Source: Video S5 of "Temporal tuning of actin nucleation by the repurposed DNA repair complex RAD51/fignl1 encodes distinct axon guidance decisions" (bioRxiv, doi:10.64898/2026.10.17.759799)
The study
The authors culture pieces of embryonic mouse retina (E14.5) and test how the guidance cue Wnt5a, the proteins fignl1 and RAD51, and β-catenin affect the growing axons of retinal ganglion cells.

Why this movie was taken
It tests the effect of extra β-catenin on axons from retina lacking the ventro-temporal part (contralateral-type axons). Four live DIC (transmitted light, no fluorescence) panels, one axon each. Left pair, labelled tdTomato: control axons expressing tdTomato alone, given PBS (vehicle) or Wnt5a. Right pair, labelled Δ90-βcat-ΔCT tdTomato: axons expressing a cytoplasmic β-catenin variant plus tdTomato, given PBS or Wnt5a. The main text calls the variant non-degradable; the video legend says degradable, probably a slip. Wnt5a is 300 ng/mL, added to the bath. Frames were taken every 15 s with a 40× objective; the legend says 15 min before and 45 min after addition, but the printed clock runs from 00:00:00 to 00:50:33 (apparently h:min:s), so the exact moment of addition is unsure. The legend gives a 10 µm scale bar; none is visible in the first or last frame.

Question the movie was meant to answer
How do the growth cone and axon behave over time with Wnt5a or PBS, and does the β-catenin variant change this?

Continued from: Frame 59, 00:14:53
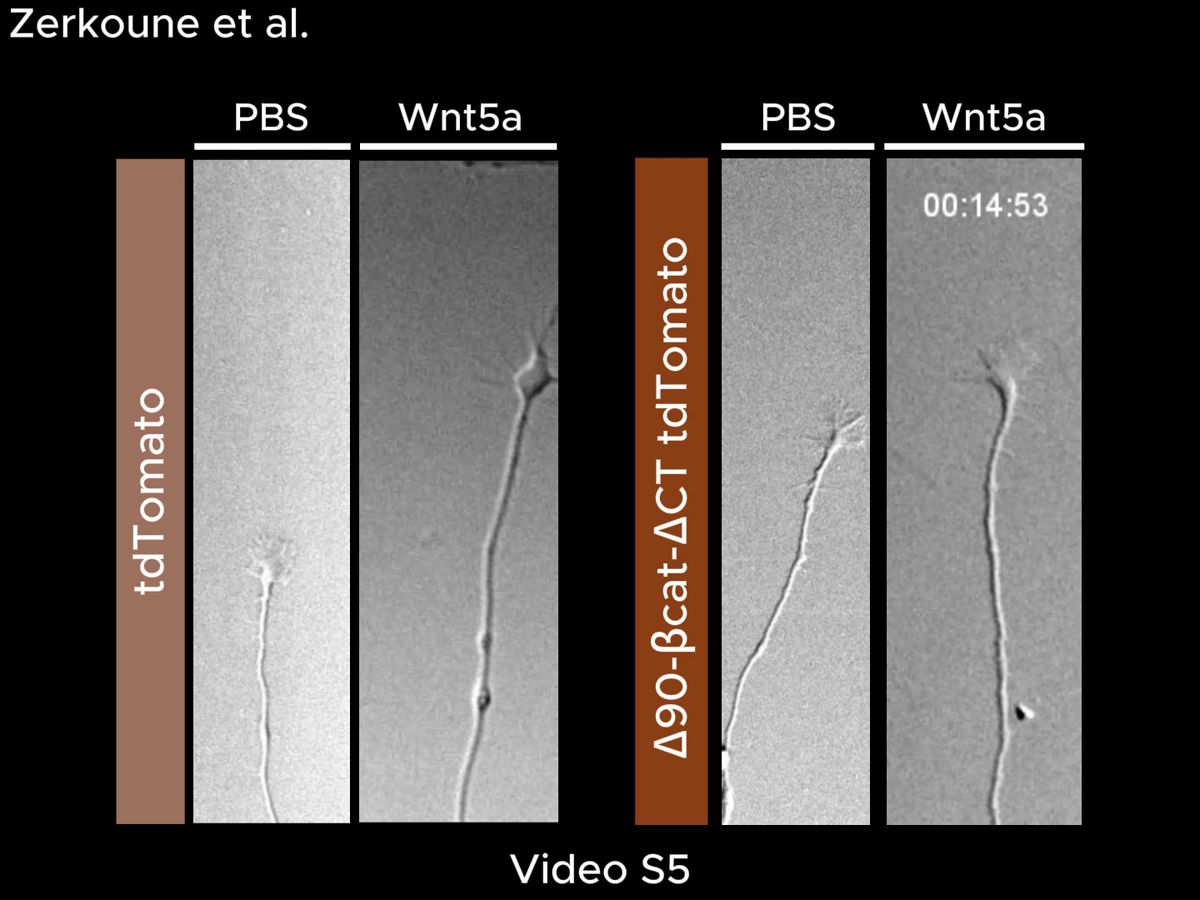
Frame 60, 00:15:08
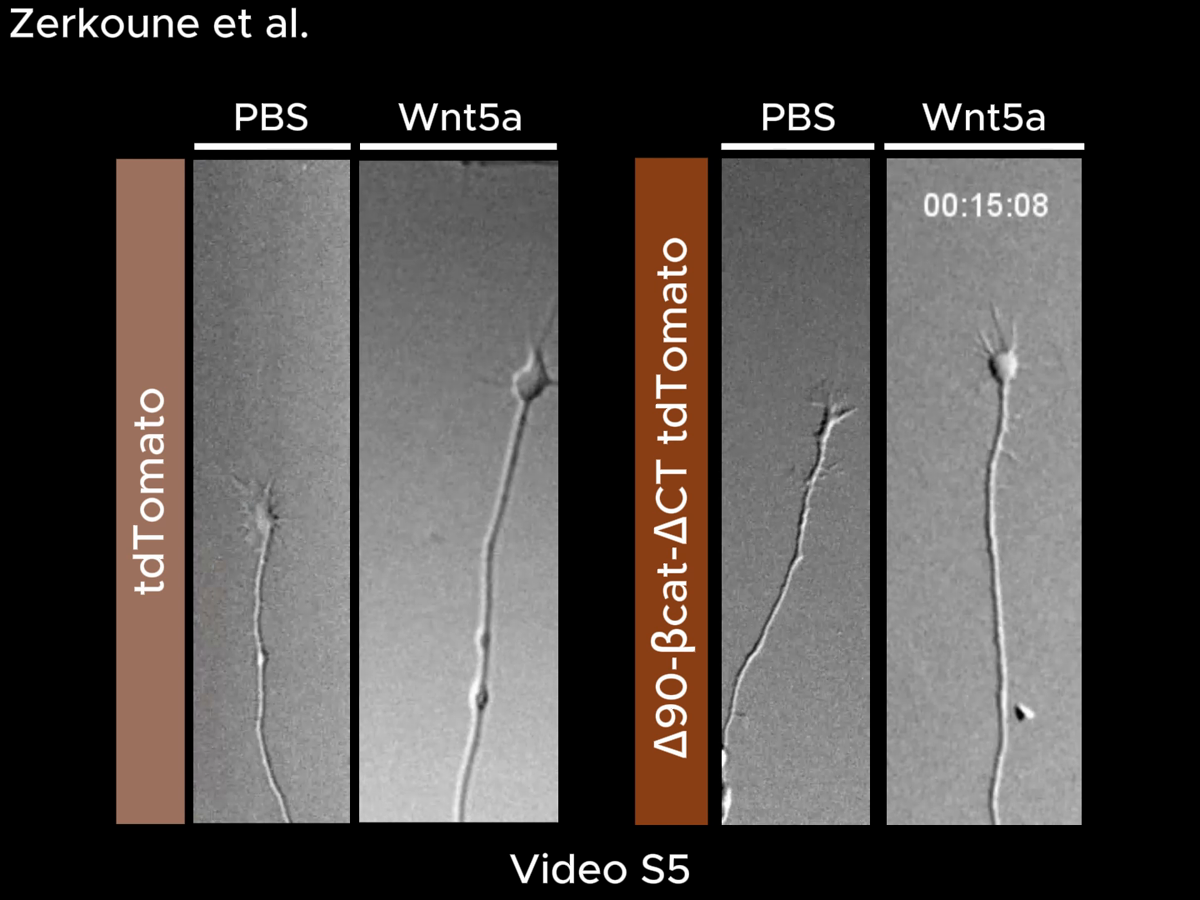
The other three axons change more in this 15 s step than usual, and illumination changes abruptly in both PBS panels, as it did one frame earlier for the control given Wnt5a. The recordings were therefore probably paused to add vehicle or Wnt5a, each leaving a gap of unknown length.

The variant axon given Wnt5a replaces its lopsided fan with a compact, rounded body bearing a few stiff filopodia ahead, while its shaft straightens and reaches slightly farther. The debris beside it stays put, so this is real remodelling. The veil has probably withdrawn while central organelles and microtubules bunch up. The control given Wnt5a keeps the compact body it showed in its own first frame after the break.

The two PBS cones instead stay irregular and spiky. The control's apparent leap is mostly field movement, since a bend low in its shaft moves with the tip. The variant PBS cone straightens and gains slightly, again favouring exploration over turning. Both Wnt5a cones are compact from their first frame after the break while neither PBS cone is, which fits an early response, but the control had already lost its veil, so persistence must decide.

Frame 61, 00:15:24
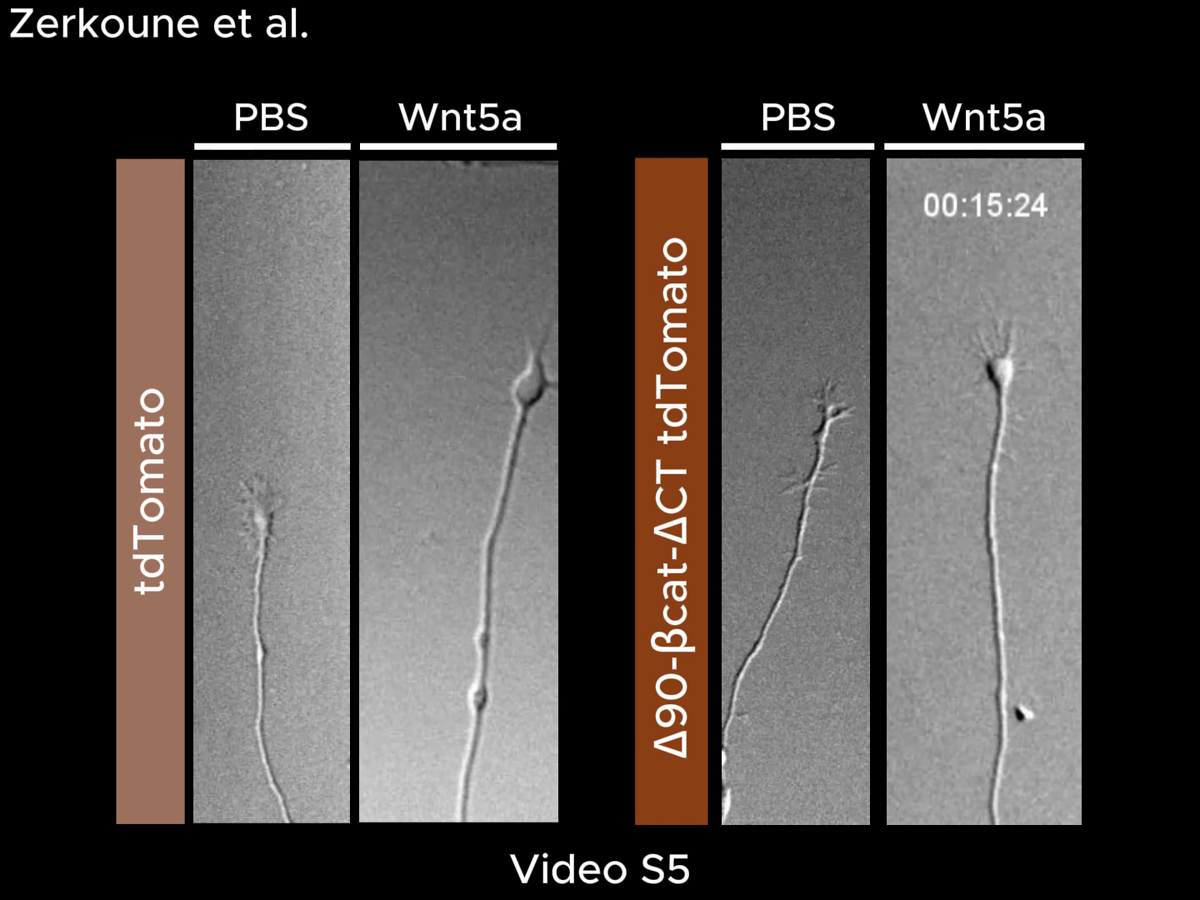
The growth cones keep making filopodia just after the probable addition, and no axon gains clear length in these 15 seconds. The variant cone given Wnt5a keeps its compact body, which becomes slightly wedge-shaped, while the few stiff filopodia give way to a finer, more splayed set. Actin assembly at the edge therefore continues, although the veil has not returned. Its body sits slightly farther back while the debris stays put, a shift still too small to call retraction.

The control given Wnt5a has a slightly smoother, rounder body with few protrusions. Its veil has not returned and its shaft swellings hold position, so its compact state persists too.

With PBS, the control cone gathers its star of filopodia into a forward fan, and the variant enlarges a filopodial cluster behind its tip, as in baseline. Both Wnt5a cones thus remain condensed while both PBS cones keep spreading, which strengthens the case for an early Wnt5a response in both genotypes.

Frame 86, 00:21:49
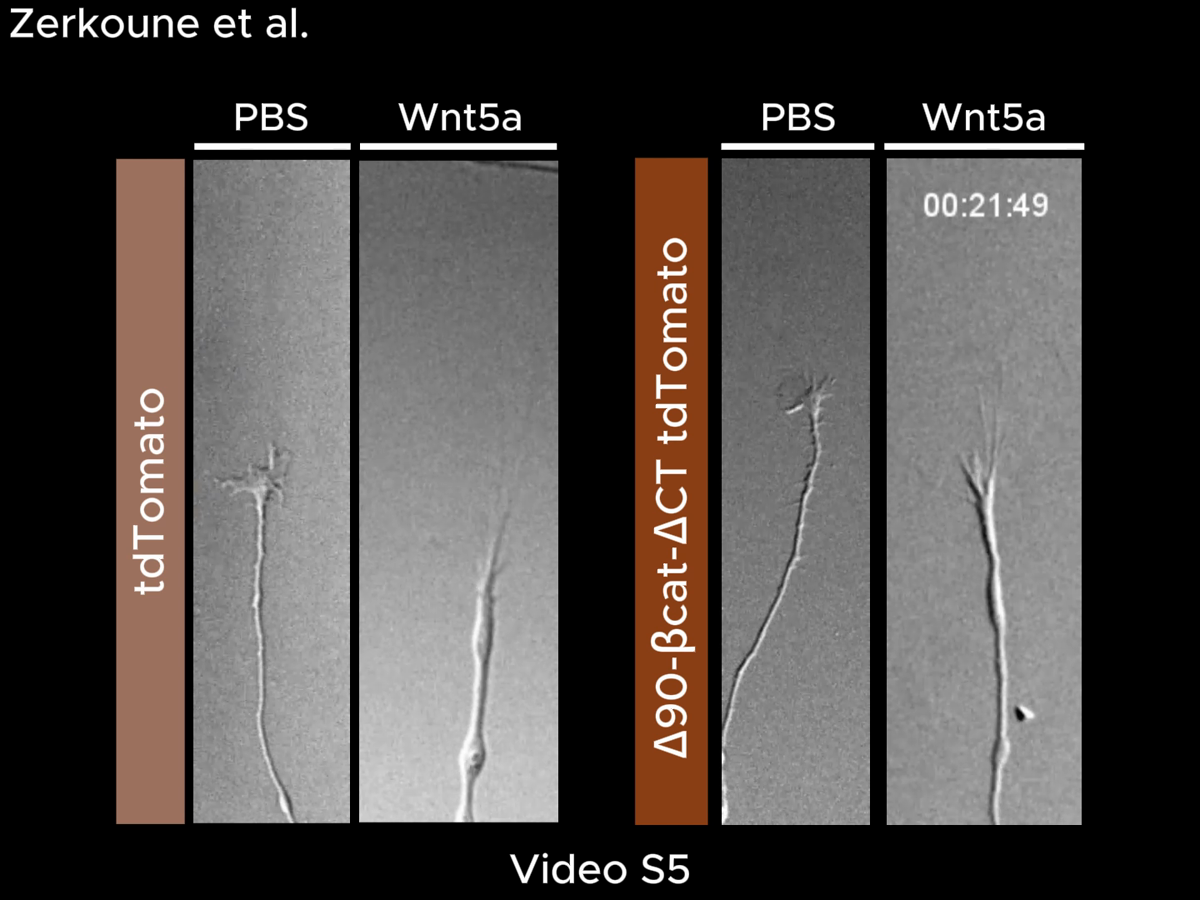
Both axons given Wnt5a now retract, while both PBS axons keep their cones and creep forward. The control's rounded cone slides back, fastest between about 16:25 and 19:45, then becomes a tapered, thickened shaft end. Its tip moves nearly three times as far as its rear shaft swelling while the substrate stays put, so field drift cannot explain the loss and most shortening is near the tip. The variant slides back past stationary debris at a nearly steady rate from about 15:24, its shaft kinking and bulging as if shortening, but slows sharply by about 19:45 and ends in a small fork.

Fine threads reaching forward from both tips are probably retraction fibres, membrane still stuck where the cone had been. Actomyosin contraction, perhaps through RhoA, probably overcomes weakened adhesion, although microtubule loss could contribute. In hippocampal axons, a cannabinoid agonist triggers retraction within minutes through Rho, ROCK and myosin II, leaving similar thin remnants (PMC4179426).

Extra β-catenin therefore neither blocks nor visibly delays the initial withdrawal here; its smaller extent may reflect partial protection or single-axon variation.

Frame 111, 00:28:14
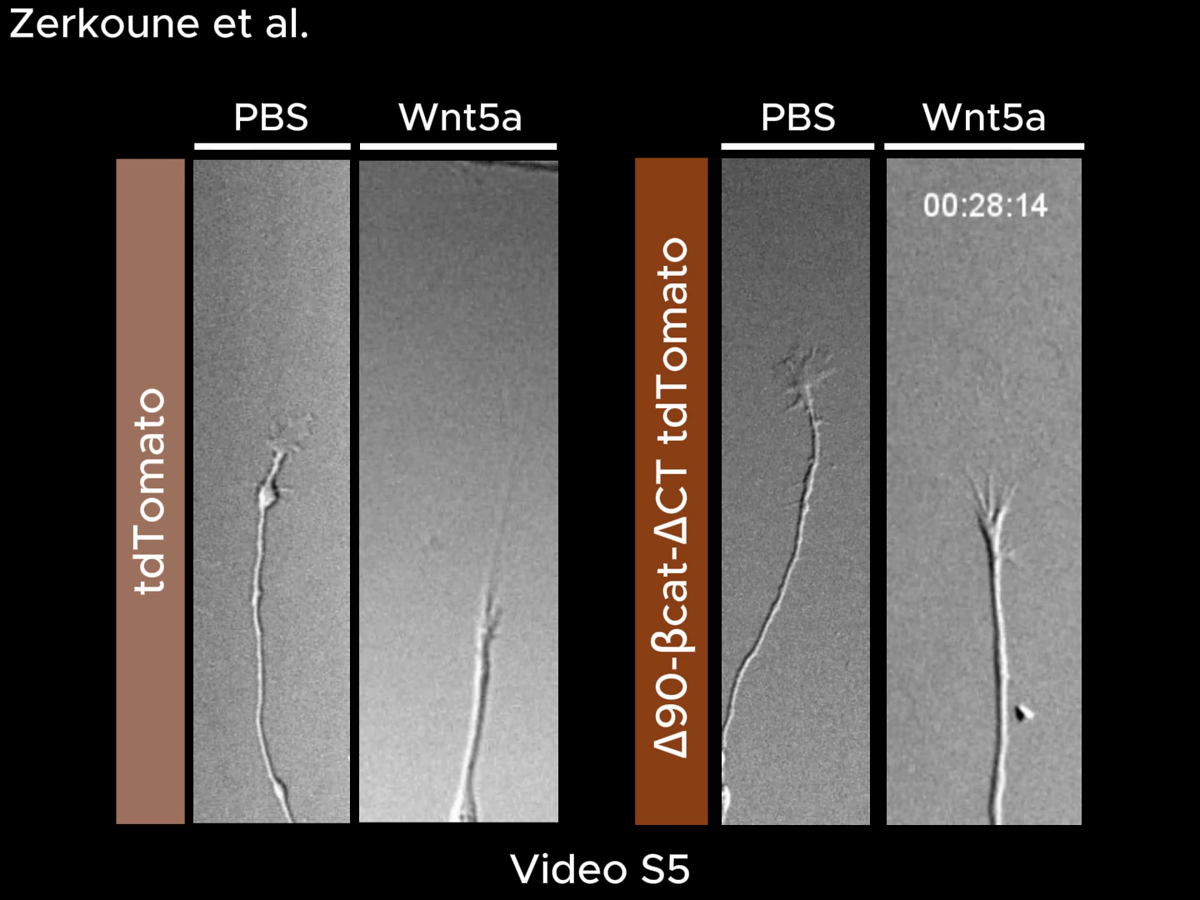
Both axons given Wnt5a keep losing ground slowly, while both PBS axons still grow. The control's tip slides back, with its shaft swelling moving about as far and leaving the view. The neighbouring axon barely shifts, so this is not drift. The distal shaft now moves nearly as a unit, so shortening probably continues farther back, perhaps through axon-wide contractile tension. A few short filopodia reappear at the tip by about 25:09, so actin assembly is not abolished, but retraction continues.

The variant given Wnt5a creeps back a shorter distance past the debris, so the stall I noted was not a full stop. Its kinked shaft straightens, and its fork becomes a small fan of splayed filopodia, perhaps the start of cone rebuilding, although no growth resumes.

The control PBS axon pushes a leading process from its former cone and opens a new veil ahead, leaving a small bulge behind. The variant PBS cone advances modestly. Extra β-catenin still does not prevent Wnt5a-associated withdrawal here.

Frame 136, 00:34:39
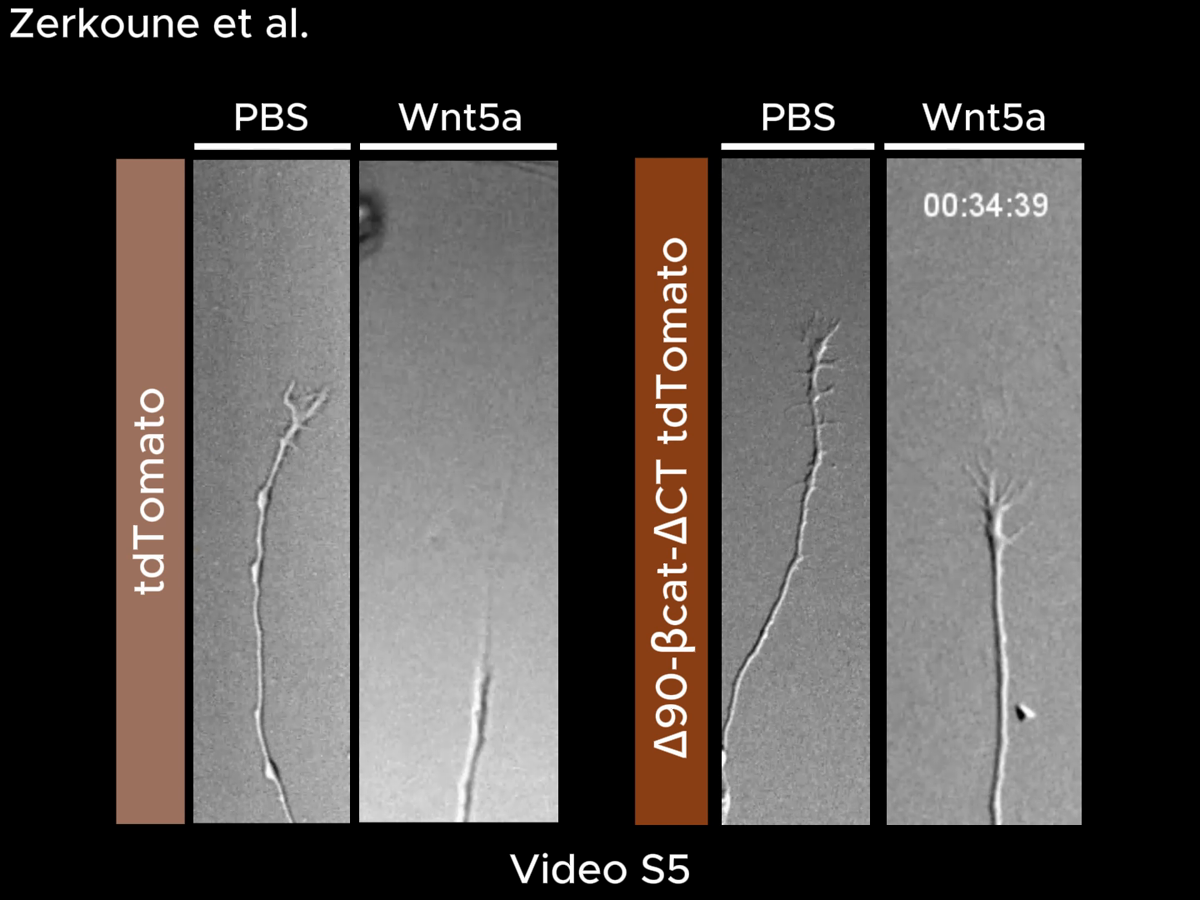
The two axons given Wnt5a now diverge. The control keeps retracting slowly, its tapered tip losing the few filopodia that had reappeared, so edge assembly there did not rebuild a cone. The faint thread ahead also shortens or fades, as expected if retraction fibres gradually release. Probably sustained contractile tension still outweighs adhesion and microtubule support.

The variant given Wnt5a stops losing ground: its shaft end holds position against the debris while its filopodia splay into a persistent fan. It has probably re-established enough adhesion and actin assembly to resist contraction, but it has not resumed growth. This fits partial protection or recovery with extra β-catenin, though its earlier stall proved temporary and one axon cannot settle it.

Both PBS axons keep extending. The control's neck lengthens as its cone narrows, then forks, while the bulge behind slims in place, suggesting redistribution of its contents. The variant's former cone becomes a slender segment still lined with side filopodia, as expected during consolidation.

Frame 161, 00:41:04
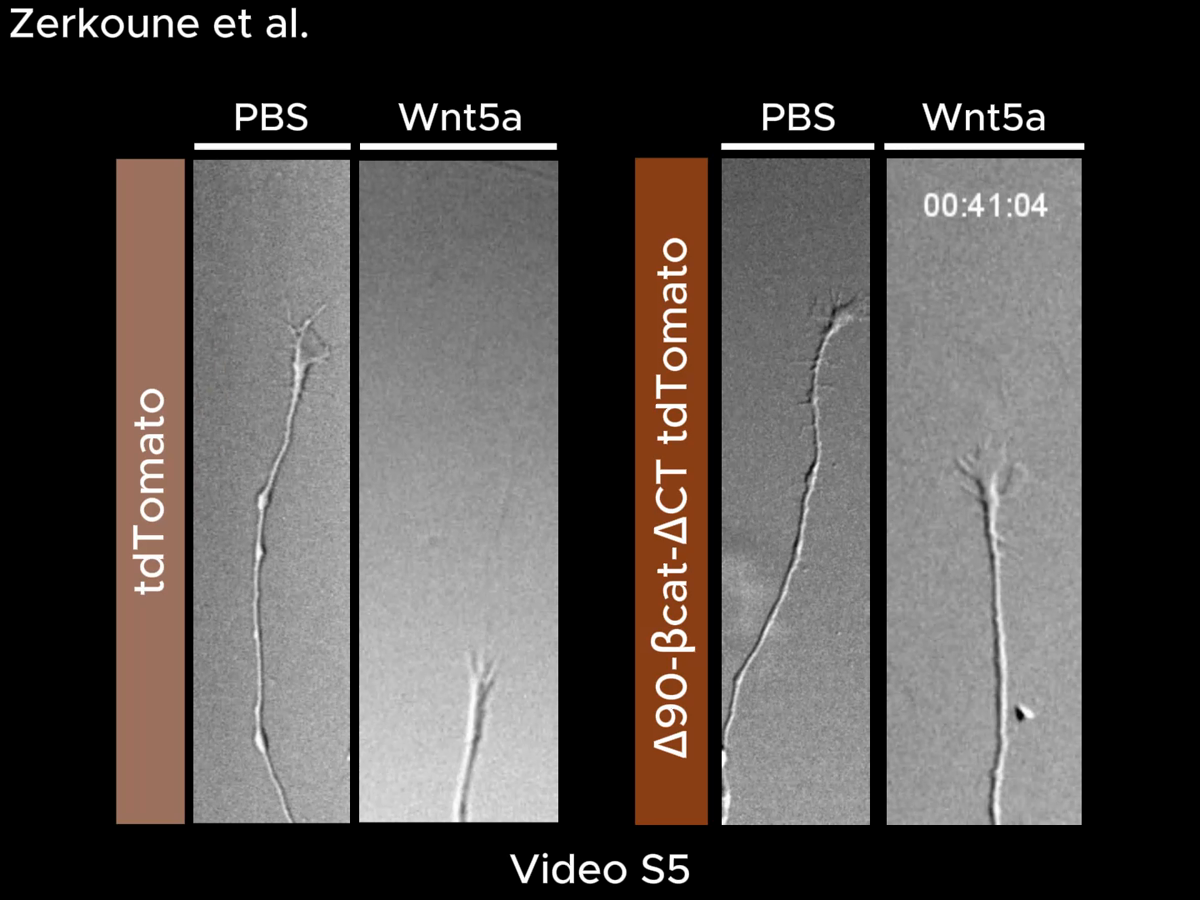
Both axons given Wnt5a are now rebuilding edge activity, so the control's retraction was not irreversible. Its tapered tip stops sliding back and from about 35:30 splays filopodia, then side filopodia, ending as a small forked cone with no gain in ground. My note that its edge assembly had failed now looks too final. Contractile tension has probably eased enough for actin assembly and adhesion to hold the tip.

The variant given Wnt5a goes further: its shaft end edges forward past the fixed debris from about 36:00 and its fan opens a faint rounded veil. Extra β-catenin may speed recovery, but the control retracted farther and may simply lag.

Both PBS axons extend. The control regains a broad, veiled cone, and its rearmost swelling moves forward while the next bend stays put, suggesting anterograde cargo. The variant briefly forks, loses one arm, and its shaft curves along the other. This looks more like real turning than its earlier swings, probably because microtubules have stabilised that arm.

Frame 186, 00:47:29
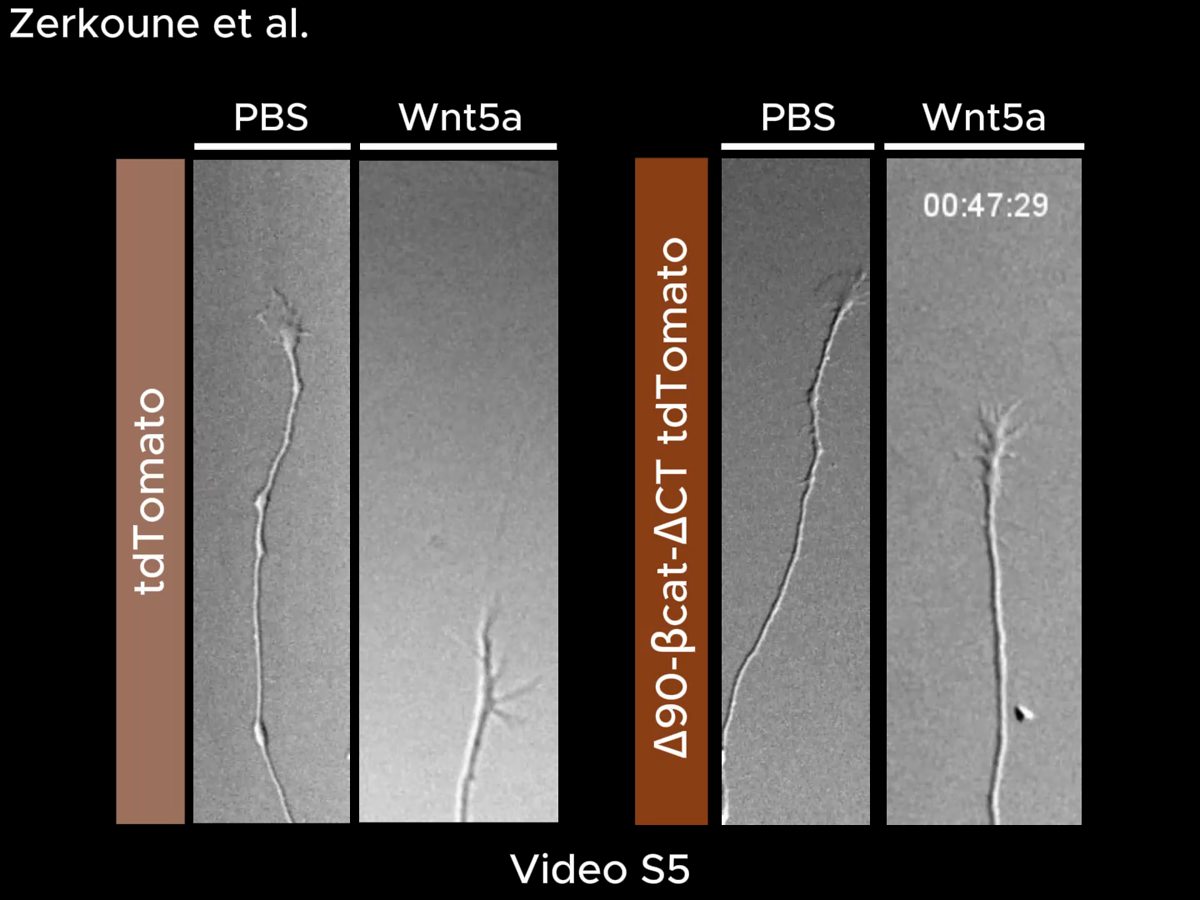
Both axons given Wnt5a now regain ground, so their retraction was reversible rather than the start of degeneration. The control splays side filopodia and at about 45:00 throws out a thick process to one side, but loses it within a minute. It then gathers into a slender leading process that reaches clearly forward, leaving a filopodial cluster on one flank. Microtubules and organelles are probably following that process, but persistent new shaft is not yet certain.

The variant's shaft end creeps past the fixed debris as its fan narrows, sprouts filopodia along the neck and reopens. It began regaining ground roughly ten minutes before the control, so faster recovery with β-catenin is possible, although the control also retracted farther. If Wnt5a remains active in the bath, receptor desensitisation could explain recovery; ligand loss is an alternative. Hippocampal axons resumed growth while a retraction-inducing agonist was still present (PMC4179426).

The control PBS axon gains modestly, its former cone thinning into shaft behind a cone angled sideways. The variant PBS shaft straightens behind its tip, probably under tension, so the turn I described was shallower than it looked.

